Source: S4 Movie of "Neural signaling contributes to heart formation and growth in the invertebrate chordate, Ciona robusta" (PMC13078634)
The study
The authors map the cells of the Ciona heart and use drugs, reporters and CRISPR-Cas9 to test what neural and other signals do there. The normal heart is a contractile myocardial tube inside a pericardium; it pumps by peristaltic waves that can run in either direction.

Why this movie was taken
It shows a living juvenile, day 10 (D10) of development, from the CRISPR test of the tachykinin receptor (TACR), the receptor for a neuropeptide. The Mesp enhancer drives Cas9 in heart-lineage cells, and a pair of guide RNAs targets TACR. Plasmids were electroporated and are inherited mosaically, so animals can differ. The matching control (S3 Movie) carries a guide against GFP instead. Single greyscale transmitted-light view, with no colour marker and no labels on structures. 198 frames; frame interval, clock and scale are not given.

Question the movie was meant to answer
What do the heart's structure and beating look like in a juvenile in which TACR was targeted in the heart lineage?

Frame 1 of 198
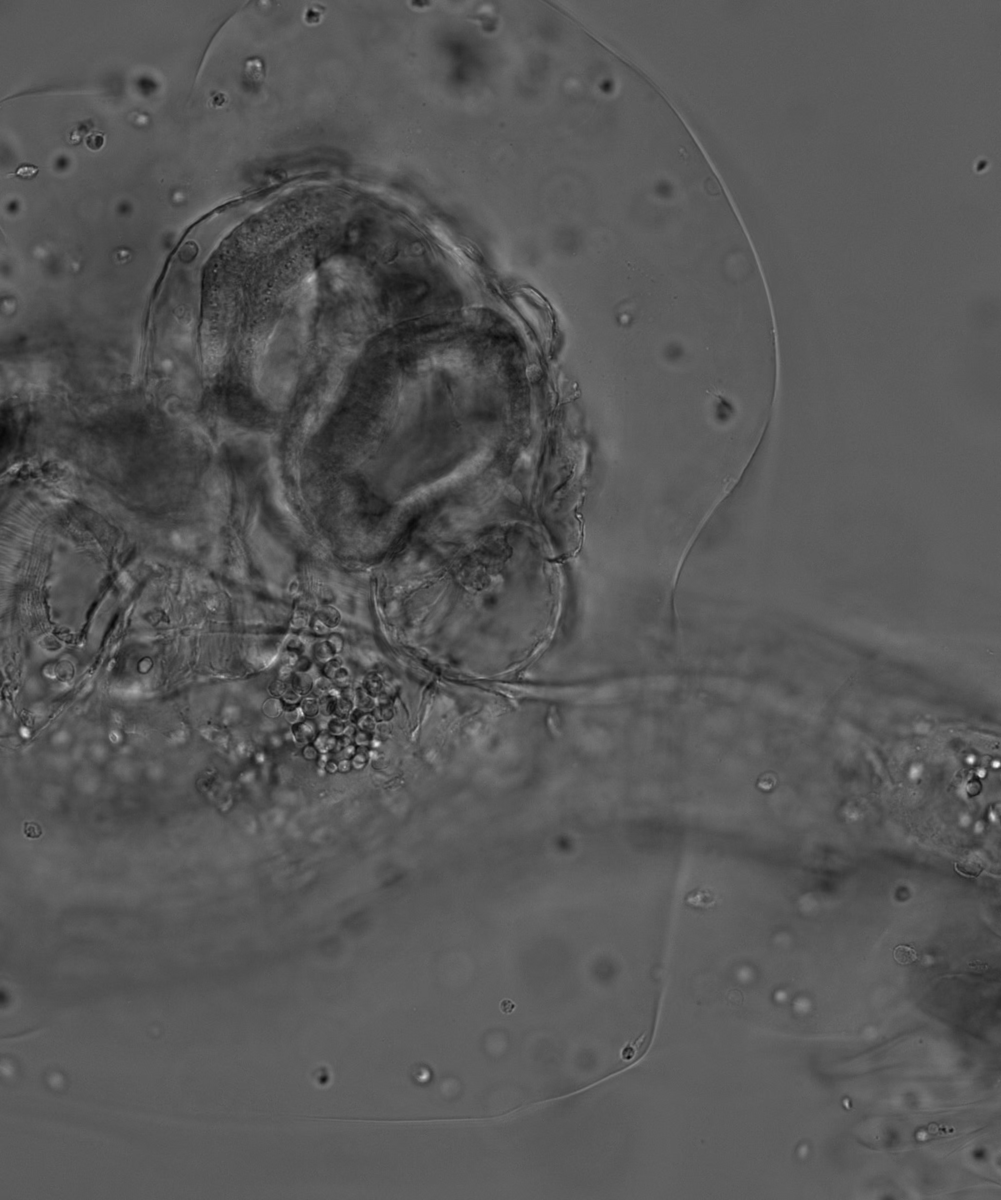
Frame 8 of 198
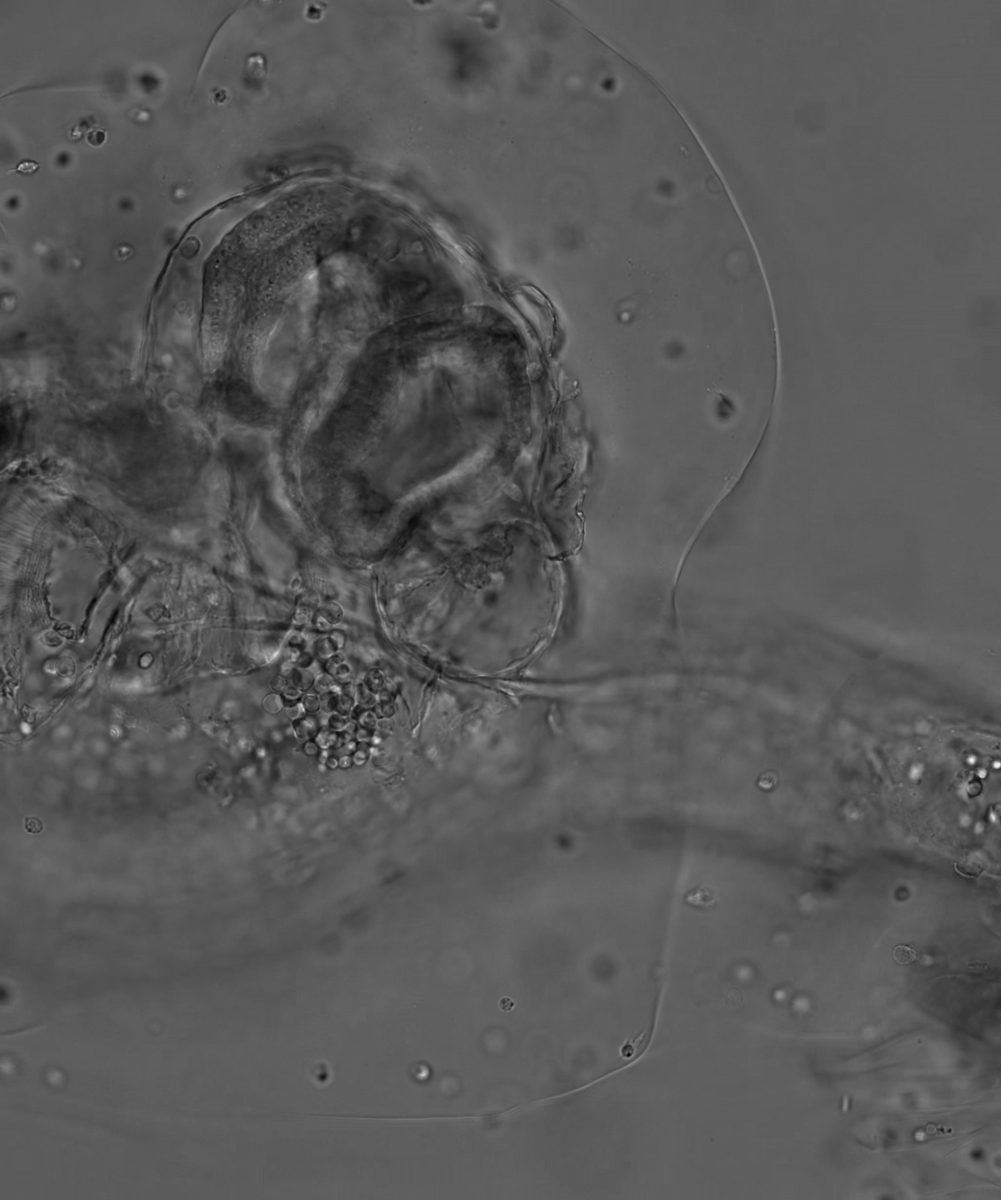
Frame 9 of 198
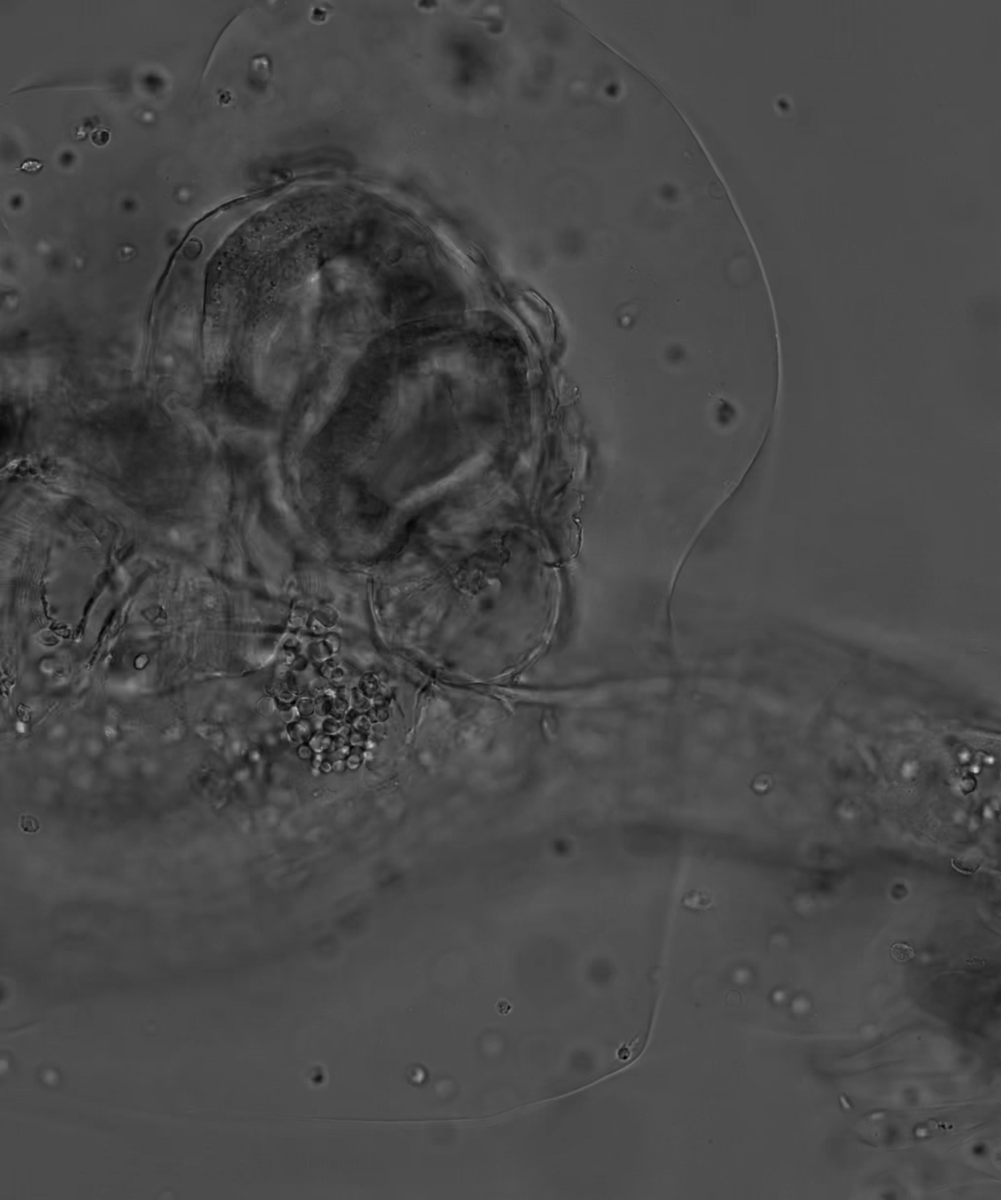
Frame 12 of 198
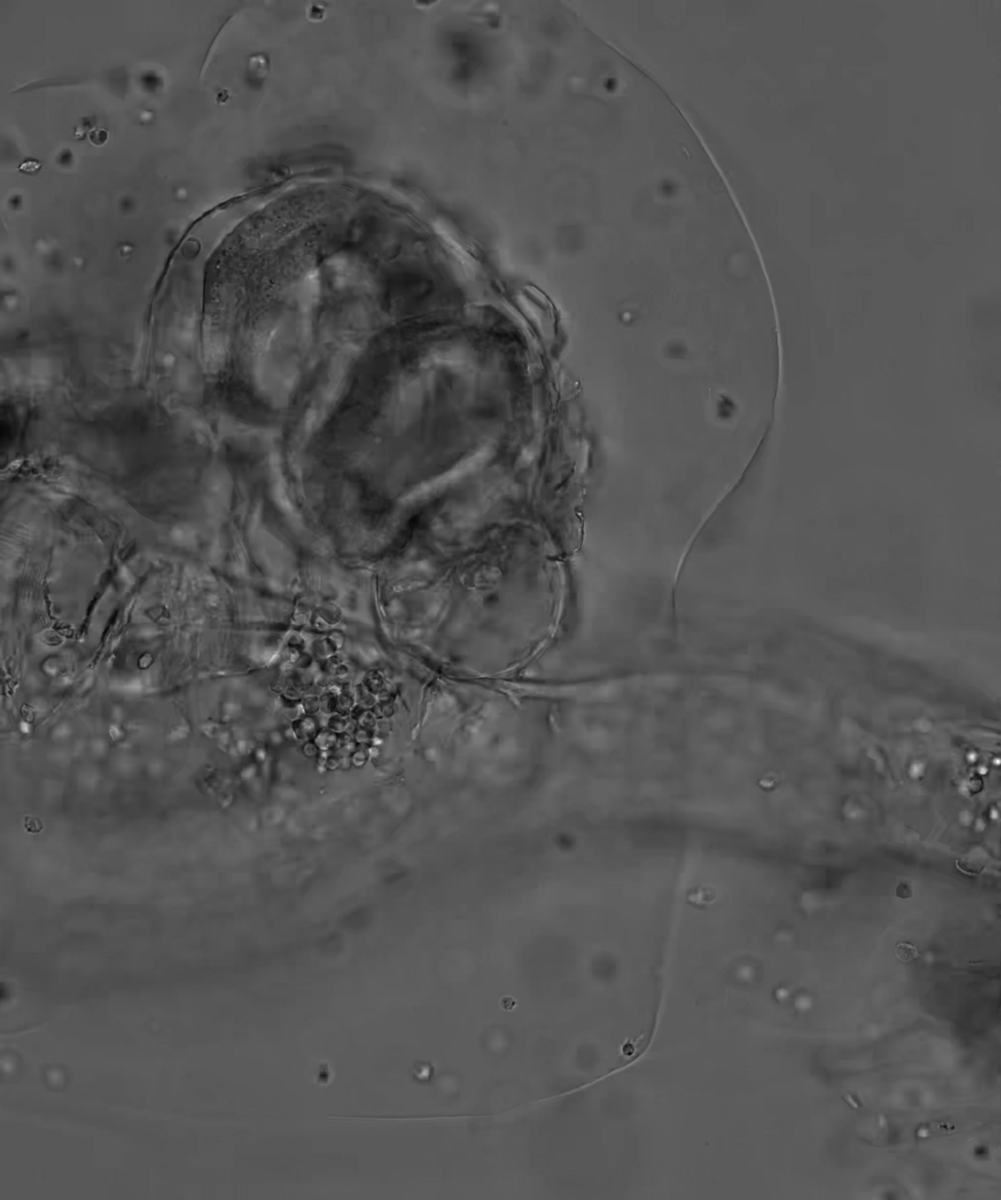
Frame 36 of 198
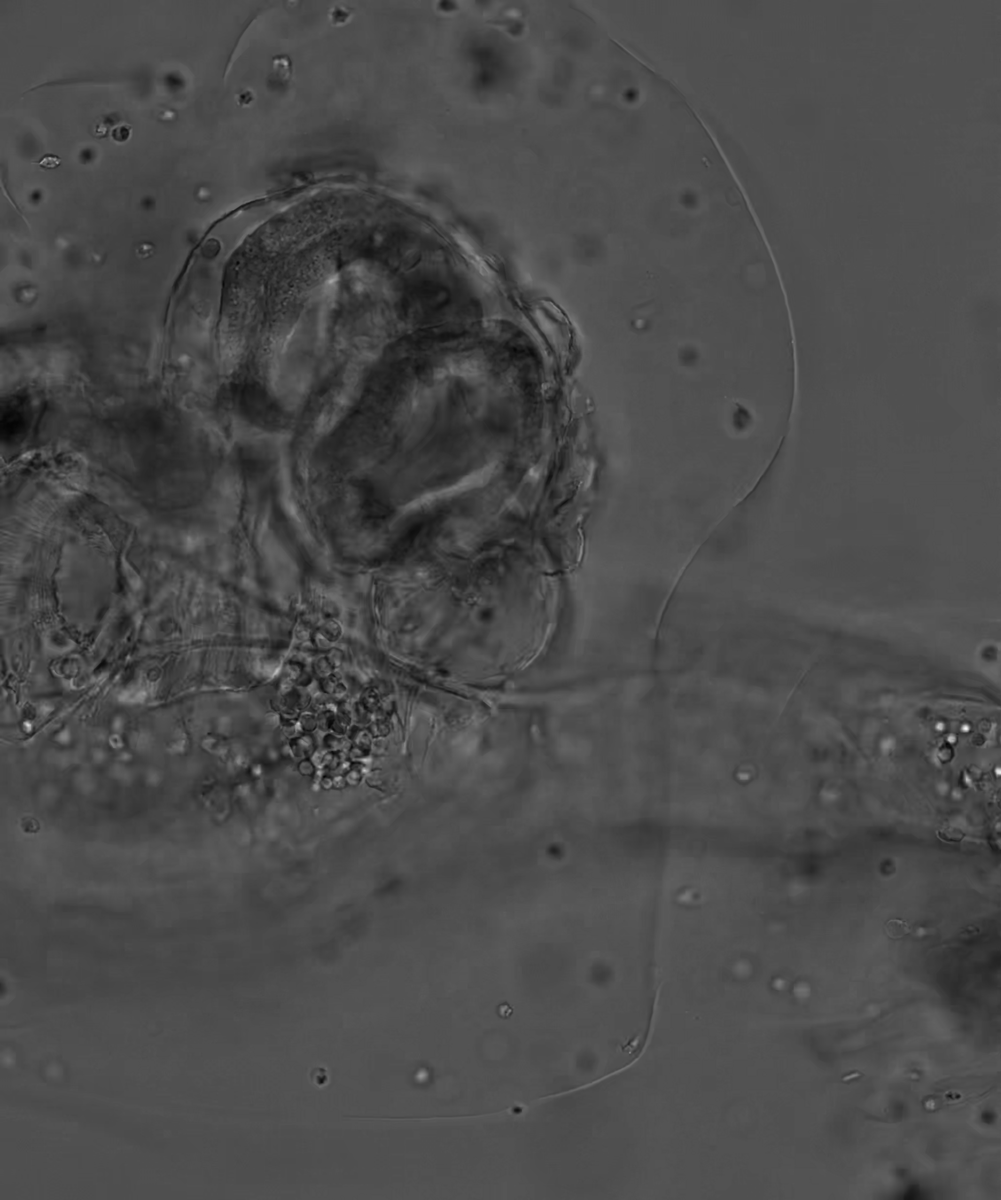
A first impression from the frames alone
The heart tissue works as a tethered contractile knot that tugs one side of its own sac, with no travelling wave. Seen: strands fan from a compact gut-side clump to the pharynx-side wall. In most beats the clump and that wall draw together while the opposite wall stays still, and the fan re-forms within two or three frames (clear near 83, 117, 124, 196). Known: a normal Ciona heart is a tube that squeezes by peristalsis. Inference: excitation and contraction survive but tube shape does not, so force goes into pulling on anchors. The strands may be stretched myocardium, the unclosed edge of the myocardial infolding, or adhesions to the pericardium. This would place TACR's role in heart shaping more than in beating, if editing is confirmed.

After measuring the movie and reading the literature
Misshapen sea-squirt heart tugs its own sac
In one ten-day-old sea squirt whose tachykinin receptor gene was targeted in heart cells, a clump with fanning strands twitched 13 times in the steady half of the movie, and each time the roof and lower-left wall of the surrounding sac moved inward, which fits the beating heart remnant that the authors already report.

The missing tests come first. Nothing here identifies muscle, shows tension in a strand or confirms editing, and only one TACR animal was filmed. The claims are about visible motion in that animal.

Its heart is not a sac-filling tube. A lumpy clump lies under the gut in a largely clear pericardium, and strands fan from it to the pharynx-side wall. In both control movies a striated tube fills the sac and a constriction moves; the TK crispant has a small twitching patch without a fan.

The twitching is real. In frames 100-198, where the body is steady, there are 13 contractions, and clump activity alone finds the same 13. Fan and clump activity rises about threefold while outside tissue does not change. Earlier stretches contain body shifts and carry no weight for wall motion.

The pull is not one-sided. The upper-right roof moves inward in 13 of 13 events, by medians of 2.4-4.2 px, and the left wall at 150 degrees in 13 of 13, by 1.1 px; the lower and right wall stays within 0.3 px. Some measurements disagree with a simple two-point pull: at 165 and 180 degrees the sign is mixed, the upper-left sector moves outward, and walls also move in the S3 control.

Whether a wave travels cannot be told. One measure put the left wall before the roof in 12 of 13 events, another found no gradient, and my phase map missed the wave even in the control. Intervals are uneven, but frame times are unknown, so I claim no rate change.

The likeliest reading is ordinary anatomy in a reduced heart: Ciona myocytes are long, and myocardium and pericardium are continuous at the raphe, so remaining muscle should pull its sac. A small tube out of focus, shed cells in the clump, or adhesions remain possible.

The paper already states the core: a hollow sac with beating cells absent or 'restricted to a small rudiment', this movie captioned 'abnormal peristalsis', and a residual band drawn in Fig 7B'. It also argues for a role in forming or maintaining myocardium and reports no heart-rate effect of the inhibitor. What is left is detail not described in what I read or in six searches. This movie does not separate shaping from beating: beating persists but is abnormal.

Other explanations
1) A small tube mostly out of the focal plane under the gut, with clump and fan at its edge (about 20%). For: a pale patch between gut and clump changes at beats 83 and 117; gut-gap activity rises 2.69 times; the authors call it 'abnormal peristalsis'. Against: no lumen or moving constriction in plane. Not excluded; needs a z-stack.
2) The clump is a pericardial body of shed myocardial cells (described in ageing animals) carried by nearby muscle (about 10%). Against: it stays joined to the fan and moves in 13 of 13 events. Needs staining.
3) Strands are adhesions rather than myocytes: not testable here; compatible with the best explanation for the clump.
4) Drift, focus or body contraction: rejected for frames 100-198, where outside tissue and the lower right wall stay still; not rejected in the earlier shifted stretches.
5) Defect unrelated to editing: 1/60 control hearts were abnormal against 22/70 TACR crispants, so unlikely, but untested in this animal.

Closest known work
Nearest: PMC13078634 (source, opened): the same phenotype, a beating rudiment in a hollow sac with abnormal peristalsis. Left as new: only one-animal detail (fan of strands, roof and left wall moving inward with each twitch, uneven intervals). PMC5023151 (passages opened): normal Ciona heart; raphe attachment, long myocytes and shed pericardial bodies explain the detail without a new mechanism; no crispant. PMC10965623 (title and opening only): injured adult Ciona myocardium, gene expression. PMC5298878 (opening only): pdgfra mutation disrupts heart-tube assembly in zebrafish and mouse; mechanics not checked. Six searches found no report of a tunicate heart rudiment pulling its pericardium; they match open-access titles and abstracts only.

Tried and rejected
Locking the movie to the lower-right wall makes that wall still by construction; retested with slow-drift removal only. Selecting beats by left-wall motion is circular for that wall; clump activity recovers the same 13 events. Order claim dropped: left-wall signal at 195 deg preceded the roof in 12 of 13 events, but this may be a brightness change in the fan, and six stations gave no gradient in late beats or in 11 earlier ones. Spectral phase maps showed no clean wave even in S3, so this method cannot deny a wave in the crispant; the S3 constriction is seen by eye. Beat-rate comparison dropped: unknown frame interval and broad peaks. Left-wall amplitudes at 165-180 deg discarded (limit hits, mixed sign).

